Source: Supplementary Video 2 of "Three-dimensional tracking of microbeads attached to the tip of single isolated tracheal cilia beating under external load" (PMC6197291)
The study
The authors isolate single cilia from the trachea of adult C57BL/6J mice, strip the membrane with Triton X-100 detergent, and add ATP to reactivate them. One end of a cilium sticks to the glass coverslip and a small polystyrene bead is attached to the other end, so that the tip can be tracked in three dimensions under different loads.

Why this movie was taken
Most measurements use cilia standing upright from the glass, where the length of the cilium cannot be seen in one image. Here an inclined cilium is shown. One end is attached to the coverslip; the free end carries a 200 nm bead. Single panel, differential interference contrast (DIC, grey), no fluorescent marker. The paper does not say which end in the image is the attached one, nor the ATP concentration for this movie. Printed clock 0 to 1.67 s, 101 frames, about 17 ms apart. Scale bar 3 µm. Experiments were done at 23 °C.

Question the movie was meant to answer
How does the shape of the cilium change over time along its length, relative to its attached and free ends?

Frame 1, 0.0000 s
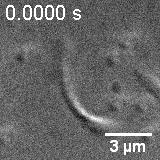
The system is a single motile cilium reduced to its engine, the axoneme. In tracheal cilia, nine doublet microtubules surround a central pair, and rows of dynein arms on each doublet use ATP to walk along the neighbouring one. Links between doublets and anchorage at the base turn this sliding into bending. Dyneins on opposite sides of the axoneme are thought to dominate in turn, giving the effective and recovery strokes that move mucus. Here detergent has removed the membrane and the cell is gone, so any beating must come from the axoneme itself, fuelled by the added ATP. With one end held on glass and a 200 nm bead on the other, the experiment asks where along the length bends form and how they travel.

The axoneme now holds one smooth bend, all in one direction, turning through most of a right angle over roughly 6–7 µm of visible length. Its middle and lower part is sharp, while the upper part blurs, probably because the inclined cilium leaves the focal plane there; its true length and curvature may therefore be underestimated. I cannot identify the bead or tell which end is attached. One frame also cannot separate an active bend, caught mid-beat, from a resting curve; motion must decide that.

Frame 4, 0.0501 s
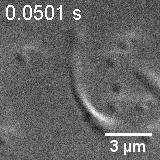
The axoneme is moving actively, which makes the first frame's curve most likely a moment in a beat rather than a resting shape. Over 50 ms its middle sweeps about 0.6–0.7 µm toward the concave side, in the same direction at every step, while nearby particles stay put, so drift of the preparation is not the cause.

The motion is not shared equally along the length. The lower end barely shifts, but the shaft beside it swings from nearly flat to a steeper slope. The upper part stays close to upright as it is carried across, so the overall bend opens somewhat. Dyneins are probably changing doublet sliding mainly near the lower end, with the more distal shaft swept along. That would fit attachment at the lower end, though the upper tip is too blurred to exclude movement in depth. Pivoting on a loose attachment could contribute; a return swing would support a true beat. I cannot yet assign this to the effective or recovery stroke.

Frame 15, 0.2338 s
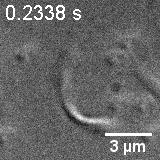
The axoneme reverses, so this is a true beat: dyneins have probably switched which side of the axoneme drives the sliding. The shaft first keeps moving toward its concave side, slowing and reaching its steepest slope at about 0.12–0.13 s. It then swings back, slowly at first, its middle covering roughly 1.6 µm by 0.23 s. Elastic recoil may help, but the shaft returns well beyond its position at 0.05 s.

The lower end stays within a few tenths of a micrometre of its place through both swings, strengthening the case that it is the attached one. A rigid pivot on a loose attachment would keep its shape; instead, curvature lies close to the lower end at the turn, then sharpens about 2 µm up the shaft as the segment below flattens. This suggests a bend travelling toward the free end, resembling a recovery stroke, though that assignment is tentative. The distal part now reaches less far, through bending, tilt in depth or defocus.

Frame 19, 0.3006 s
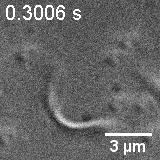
The axoneme continues its return swing, and the bend is now clearly passing along it toward the free end. The upright distal shaft is carried about 0.9–1 µm toward the convex side at a fairly steady pace, without reversal, while the lower end stays in place. The point of sharpest curvature shifts from about 2 to about 3 µm along the shaft from that end. As it moves, the flat arm lengthens and the upright arm shortens, so shaft is passing through the bend. This probably explains part of the distal part's shorter reach, though tilt in depth may still add to it.

The segment nearest the lower end now dips by about 10 degrees before turning upward, while the shaft right at that end stays level: a shallow S-shape, with curvature of the opposite sign near the attachment. Active sliding has probably reversed there while the earlier bend persists farther out, as when a new bend starts behind an old one. Passive bending against the anchorage could do the same, and the lower end is too blurred to separate the two.

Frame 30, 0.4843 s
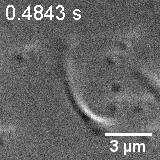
The axoneme ends its slow return swing and drives back toward its concave side in a much faster stroke. Until about 0.40–0.42 s the upright shaft still moves the old way, only about 0.7 µm and slowing, while the bend creeps to about 3.7 µm from the lower end. Near the attachment the shaft keeps its opposite curve even as the swing almost stops. Drag alone should let that curve relax, so dyneins there are probably holding it.

The shaft then sweeps back about 2 µm in under 70 ms. As the reverse curve fades, the point of sharpest curvature shifts smoothly toward the lower end, reaching about 2 µm from it by 0.45 s, and then spreads into one broad curve. Dyneins have probably switched sides near the attachment. A new bend forming there could merge with the old one as it unfolds and look like this, so the old bend need not be travelling backward. The distal shaft also straightens and reaches farther, though tilt toward the focal plane may contribute.

Fast, extended motion one way and slow, folded motion the other resemble effective and recovery strokes, supporting the earlier tentative recovery assignment. Stored elastic energy may add to this stroke's speed.

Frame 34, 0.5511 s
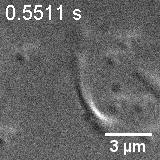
The axoneme finishes its fast stroke and comes to a turning point. The middle of the shaft keeps moving toward its concave side but slows, covering about 0.3 µm in the first 17 ms and almost nothing after about 0.53 s. Driving sliding is probably now balanced by the stiffness of bent doublets and their links, and dynein dominance is probably about to switch sides. Any backward movement in the last frame is too small to count as a reversal.

The lower end stays in place while the shaft beside it steepens and the distal shaft is carried along, nearly upright and extended. Curvature therefore ends up mostly near the presumed attachment, as at the first turn.

These turns are about 0.41–0.42 s apart, giving roughly 2.4 beats per second, with the slow stroke taking about twice as long as the fast one. Cilia on intact mouse trachea beat at about 12–13 Hz even at room temperature (PMC4199259), so cooling alone is unlikely to explain this pace. Isolated mouse tracheal cilia given ATP alone beat at only 1–2 Hz, and faster when cAMP is added (PMC11312401), so missing cell signals are a likely cause, with ATP supply and load possible contributors.

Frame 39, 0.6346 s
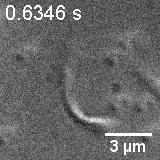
The axoneme begins its second slow return swing, so dynein dominance has probably switched again and the cycle is repeating. The shaft holds nearly still until about 0.57 s, extending the pause at the turn to roughly 35 ms, before its middle moves about 0.9–1 µm toward the convex side by 0.63 s. Doublets held bent by opposing dyneins may need this time for one side to release and the other to take over; a slow elastic release could look similar.

The lower end again stays in place. The segment beside it flattens first, while curvature gathers into a tighter turn about 2 µm up the shaft, with the upright distal part carried along and reaching less far. The first return swing passed through nearly the same shape, which supports an ordered, base-to-tip bend rather than passive swinging. Any opposite curvature near the attachment is still too slight to claim.

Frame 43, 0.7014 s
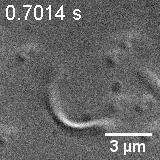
The axoneme carries on its second return swing, and the bend again travels from the presumed attachment toward the free end. The upright distal shaft moves another 0.9–1 µm toward the convex side at a fairly even pace. The turn shifts from about 2 µm to roughly 3 µm from the lower end, and the visible upright arm shortens as the near arm lengthens, though defocus probably hides part of the tip.

The near segment changes from flat to dipping, and from about 0.67 s it rises toward the lower end and then levels, giving a shallow S-shape. Opposite curvature has thus returned there at about the same stage as in the first cycle and by a similar amount, which makes it part of the beat rather than chance flexing. Dyneins near the attachment have probably begun driving sliding the other way while the older bend persists farther out. Passive bending against the anchorage, under drag on the distal shaft, still cannot be excluded.

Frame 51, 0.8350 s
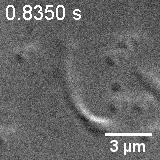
The axoneme completes its second slow swing and fires its second fast stroke, so dynein dominance has probably switched sides again. The folded distal shaft moves about 0.7 µm more toward the convex side until roughly 0.77 s, while opposite curvature persists near the presumed attachment. It then sweeps back about 2 µm in under 70 ms, nearly three times as fast, as the lower end stays in place.

At the start, the distal shaft is already swinging back and reaching farther while the near segment is still S-shaped. By 0.82 s that reverse curvature has gone and a tight turn sits about 2 µm from the lower end, broadening by 0.835 s. Unfolding therefore does not visibly wait for the near segment, so stored elastic energy or sliding transmitted along the doublets may help.

This fast stroke starts about 0.36 s after the first, mainly because the slow swing was shorter. The earlier 2.4 beats per second is therefore only approximate, perhaps reflecting irregular dynein switching.

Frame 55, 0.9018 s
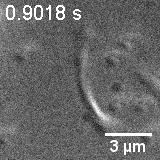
The axoneme carries its second fast stroke to a slower finish, with dyneins probably still driving sliding the same way. Its middle moves another 1 µm or so toward the concave side, about half the speed of the preceding sweep. After the first step it moves evenly, about 0.2–0.25 µm each 17 ms, with no stop or reversal yet. Growing elastic resistance in the bent doublets and their links is the likely brake; waning dynein drive could look similar.

The lower end again stays nearly in place while the segment beside it swings from almost flat to steep. The distal shaft is carried across nearly upright and is visible farther out, so the whole axoneme opens into a shallower curve. This supports unfolding from the presumed attachment outward, although tilt toward the focal plane may add to the apparent reach. A compact spot rides with the far end, beyond a dim stretch of shaft; it may be the bead, or only the tip coming back into contrast.

This stroke has now lasted about 0.13 s, against roughly 0.2 s for the preceding slow swing, so the earlier two-to-one ratio does not hold for every beat.

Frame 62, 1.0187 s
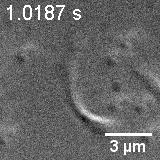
The axoneme finishes its second forward stroke, turns, and begins a third slow return swing, so dynein dominance has probably switched once more. Its middle creeps only about 0.1 µm farther toward the concave side by 0.935 s. By 0.97 s the segment beside the lower end is just beginning to flatten, while the more distal shaft is still close to its farthest concave-side position. The distal shaft then follows, moving roughly 1 µm toward the convex side in 50 ms. That order fits a switch starting near the presumed attachment, with the outer shaft lagging through drag and the time a bend takes to travel, but the lead is only about one frame and so is weak evidence. Curvature gathers into a turn about 2–2.5 µm up the shaft, as before; no opposite curvature shows yet.

The three turns, near 0.13, 0.55 and 0.95 s, are about 0.4 s apart, so 2.4 beats per second holds better than I suggested: the longer forward stroke compensated for the shorter return swing. Two intervals cannot show that this is regulated.

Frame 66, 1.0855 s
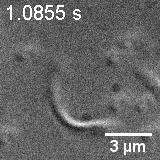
The axoneme continues its third slow swing, passing its bend toward the free end while the shaft near the presumed attachment begins to curve the opposite way. The upright distal shaft moves about 1.1 µm toward the convex side at a nearly even pace, as the turn shifts from roughly 2–2.5 to 3 µm from the lower end, which stays nearly in place. The near segment flattens by about 1.05 s, then dips and rises toward that end from about 1.07 s, giving a clear shallow S-shape.

Opposite curvature thus appears about 0.12 s after the turn, much as in the second cycle, suggesting a reproducible delay between successive dynein switches near the attachment. At this scale viscous drag follows speed, yet the reverse curve grows while the speed barely changes. That modestly favours active sliding over passive bending by drag alone, though the changing shape also alters the load. The distal arm again looks shorter, partly because shaft is passing through the bend and perhaps because of tilt out of focus.

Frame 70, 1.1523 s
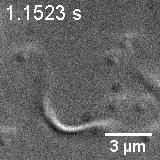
The axoneme nears the end of its third slow swing, with two opposite bends along its length: the older one moving toward the free end and a reverse one near the presumed attachment. The upright shaft moves another 0.8–0.9 µm toward the convex side, somewhat more slowly toward the end, with no reversal yet. The main turn shifts from about 3 to 3.5 µm from the lower end, which stays nearly in place. The near segment rises more steeply toward that end before levelling, so the S-shape is clearer.

This reverse curve deepens until about 1.13 s and then largely holds while the shaft slows. Passive bending by drag should tend to relax as speed falls, so dyneins near the attachment are probably sliding doublets actively, although the changing shape also alters the load. The swing has now lasted about 0.2 s, close to when the second fast stroke began. The doublets may be storing elastic energy for a third, but no such stroke is visible.

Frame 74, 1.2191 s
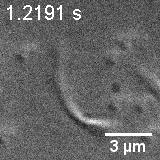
The axoneme fires its third fast stroke, so dyneins have probably switched sides again near the presumed attachment. The shaft barely moves until about 1.17 s, then its middle sweeps roughly 1.5 µm toward the concave side in 50 ms. The lower end stays nearly in place. This start comes about 0.39 s after the second stroke's, keeping the rhythm near 2.4–2.5 beats per second.

The distal shaft becomes visible farther out at 1.17 s, while the near segment is still S-shaped. The reverse curve then fades, leaving that segment flat by 1.20 s and sloping by 1.22 s. The order matches the second stroke, so early unfolding is probably characteristic, with stored elastic energy as one possible contributor.

The main turn shifts smoothly from about 3.5 to about 2 µm from the lower end, as in the first fast stroke. The old bend unfolding and merging with a new one of the same sign near the attachment could still look like this.

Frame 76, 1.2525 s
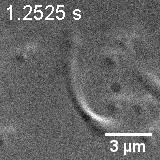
The axoneme continues its third fast stroke, slowing only gradually, so dynein drive, perhaps aided by stored elastic energy, is probably still outweighing drag and internal stiffness. Its middle moves about 0.85 µm farther toward the concave side, roughly 0.5 µm in the first 17 ms and less than 0.4 µm in the next, without a pause or reversal. About 80 ms into their strokes, the first and second were moving at similar, also falling, speeds, so braking so far looks much the same from beat to beat.

The lower end stays in place while the segment beside it swings from nearly flat to a clear slope. The distal shaft is carried across almost parallel to itself, and the turn opens into a broad arc. If bending is mostly in the image plane and doublets do not slip at the base, local angle reflects their sliding displacement. Sliding is therefore probably changing mainly near the presumed attachment, with little change farther out. The axoneme again becomes visible farther out, through unfolding, tilt toward focus, or both.

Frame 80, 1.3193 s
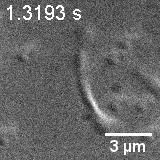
The axoneme brakes toward the end of its third fast stroke, so dynein drive is probably coming into balance with the elastic resistance of the bent doublets and their links. Its middle moves another 0.7 µm or so toward the concave side, about 0.3 µm in the first 17 ms but only about 0.1 µm in each of the last two steps. It has not reversed. Drag falls with speed at this scale, so drag alone is unlikely to stop the stroke; waning drive remains possible.

The segment beside the lower end, which stays in place, steepens further, while the distal shaft keeps nearly the same angle. Curvature is thus being confined near the presumed attachment, as at earlier turns. Such a bend may load the dyneins there and favour their switching; control by curvature best explains beating in Chlamydomonas axonemes (PMC4924999) but is not tested here.

The stroke has lasted about 0.15 s and swept roughly 3 µm, much like the second.

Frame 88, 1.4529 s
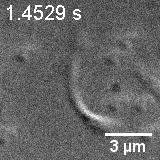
The axoneme completes its third forward stroke, holds, and begins a fourth slow return swing, so dynein dominance has probably switched again. After a final creep of only about 0.1 µm, the bent shaft stays nearly still until about 1.39 s, a pause of roughly 50 ms, slightly longer than at the second turn. The return then accelerates, carrying the middle about 0.8 µm toward the convex side by 1.45 s. Elastic recoil against drag should be fastest at release, so this gradual start favours dyneins building up opposing drive, although slow release of the previously active ones could look similar.

The segment beside the lower end begins flattening by about 1.40 s, while the distal shaft hardly moves until afterwards. Curvature gathers about 2.5 µm up the shaft, repeating the base-first order, with no opposite curvature yet.

This turn, near 1.36 s, again comes about 0.4 s after the last. The beat period thus stays steady although the pauses and strokes within it vary.

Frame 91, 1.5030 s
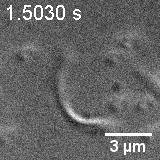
The axoneme continues its fourth slow return swing, carrying its older bend toward the free end while the shaft near the presumed attachment starts to curve the opposite way. The distal shaft moves about 0.9 µm toward the convex side at a nearly even pace, and the turn shifts from about 2.5 to 3 µm from the lower end, which stays in place. The near segment flattens by 1.486 s, and by 1.50 s it rises slightly toward that end before levelling, a shallow S-shape.

Opposite curvature thus appears about 0.14 s after this turn, against 0.12 s in the two previous cycles. The difference is roughly one frame, but it matches the longer pause, so dynein switching near the attachment may be timed from the start of the return rather than from the turn itself.

The faint distal part now leans somewhat toward the concave side, probably lagging under drag on shaft and bead; tilt in depth could look similar.

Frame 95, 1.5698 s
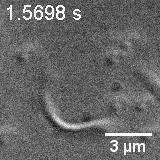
The axoneme carries its fourth slow swing further, with the older bend moving outward while the reverse one deepens near the presumed attachment. The distal shaft moves another 1 µm or so toward the convex side in fairly even steps. The main turn shifts from about 3 to nearly 3.5 µm from the lower end, which stays in place. The near segment changes from almost flat to a clear rise toward that end before levelling, so the S-shape is now unmistakable.

The reverse curve again grows without a matching rise in speed, so dyneins near the attachment are probably sliding doublets actively there; the changing shape also alters drag, so this is not proof. The visible upright arm shortens markedly, more than bend travel alone explains, so tilt out of focus probably contributes.

No fast stroke has begun, although 0.40 s have passed since the third, against earlier intervals of about 0.36 and 0.39 s. The longer pause at the last turn has probably delayed the next switch.

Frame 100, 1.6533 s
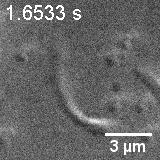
The axoneme ends its fourth slow swing and fires a fourth fast stroke, so dyneins have probably switched sides again. The shaft nearly halts until about 1.60 s, when the distal part becomes visible farther out and the reverse curve near the presumed attachment begins to flatten, before the middle moves much. The middle then sweeps about 0.25 µm in one step and 1.2 µm in the next two, while the lower end stays nearly in place. This order suggests both bends start releasing together, through dynein switching, stored elastic energy or both, though tilt toward focus may explain some of the distal reach. By 1.65 s the near segment slopes and one broad bend remains, centred roughly 2 µm from the lower end.

The stroke begins about 0.43 s after the third, against 0.36 and 0.39 s earlier. Yet each of the last three return swings took about 0.2 s once moving, so the longer turning pause explains most of this delay, as I suspected; the slower first return shows that swing time can vary too.

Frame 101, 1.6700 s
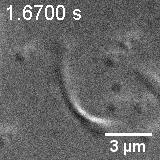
The axoneme continues its fourth fast stroke, still in the same direction when the movie ends, so dyneins are probably still driving the sliding that opens it. Its middle moves about 0.35 µm farther toward the concave side in 17 ms, roughly two-thirds of the preceding step. Growing elastic resistance may already be braking it, as in the earlier fast strokes, but one step cannot establish that.

The lower end stays in place while the segment beside it steepens. The distal shaft is carried across at nearly the same angle and becomes visible slightly farther out, through unfolding or tilt toward focus.

Across the movie, new curvature repeatedly begins near the presumed attachment and travels toward the free end during slow returns; fast strokes unfold the shaft into a broad arc. This repeating order supports dynein switching within the axoneme itself, without cell or membrane. The attached end remains inferred, the spot that rides with the far end is only a candidate for the bead, and motion in depth is unresolved.

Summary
A tracheal axoneme, without cell or membrane, uses ATP-driven dyneins to slide doublet microtubules, and its links and anchorage turn that sliding into bending. This one beat throughout the movie at about 2.4 cycles per second. The fast strokes probably correspond to effective strokes and the slow returns to recovery strokes. Speed alone is a poor guide, because in isolated mouse cilia the effective stroke can be the longer one (PMC11312401). The extended and folded shapes fit better, as do the pauses after fast strokes: tracheal cilia are reported to rest at the end of the effective stroke (cited in PMC12517402).

Fast strokes toward the concave side ended near 0.13, 0.53, 0.94 and 1.36 s, and a fourth began near 1.60 s and was unfinished at the end. Turning points lasted up to about 50 ms. Slow returns ran from about 0.13 to 0.42, 0.57 to 0.77, 0.97 to 1.17 and 1.40 to 1.60 s. In every return, a bend moved away from the nearly stationary lower end while an opposite curve formed behind it. Each fast stroke removed that reverse curve and opened the shaft into a broad arc. The repeated order suggests that dynein dominance switches sides within the axoneme itself.

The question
The movie answers this partly. Shape change depends strongly on position. The lower end stays within a few tenths of a micrometre and is probably attached. The shaft beside it changes angle most, while the distal shaft is largely carried across. At the turns, curvature lies near the presumed attachment (0.5511 and 1.3193 s). During returns it passes outward, from about 2–2.5 µm (1.0187 s) to 3.5 µm (1.1523 and 1.5698 s, both S-shaped). Fast strokes restore a broad arc (1.2525 and 1.6700 s). The authors describe a wave running from the adhesion point to the free end, which matches this assignment of the ends. A compact spot rides with the far end in the extended phases, beyond a dim stretch of shaft (0.9018 s). It may be the bead. Defocus still hides the free end's shape and much of its motion in depth.

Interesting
1. The main bend kept the same direction in every phase, and only the near segment reversed. Averaged over three beats, the projected shaft is an arc of about 0.3 radians per µm. The axoneme may carry a built-in curve with the beat added to it, as measured in *Chlamydomonas* (about 0.25 radians per µm; PMC4924999). Inactive isolated mouse tracheal cilia are reported to be curved (PMC3555913). I am sure of the one-sided shape, but not of its cause here, since tilt or the anchorage could contribute. Vanadate or ATP removal, with imaging in depth, would show the resting shape.

2. Reverse curvature appeared 0.12–0.16 s after each of the four turns, grew without rising speed, and largely held while the shaft slowed. This suggests active sliding near the attachment rather than passive bending by drag; I am moderately confident. Varying viscosity and bead size while tracing curvature would test it: passive bending should scale with load.

3. Turns stayed about 0.4 s apart, yet fast strokes began 0.36, 0.39 and 0.43 s apart, partly because pauses varied. Switching might be triggered by bend or tension rather than a fixed clock. Confidence is low with so few cycles; longer recordings, ATP titration and holding the tip at different bends could test this.

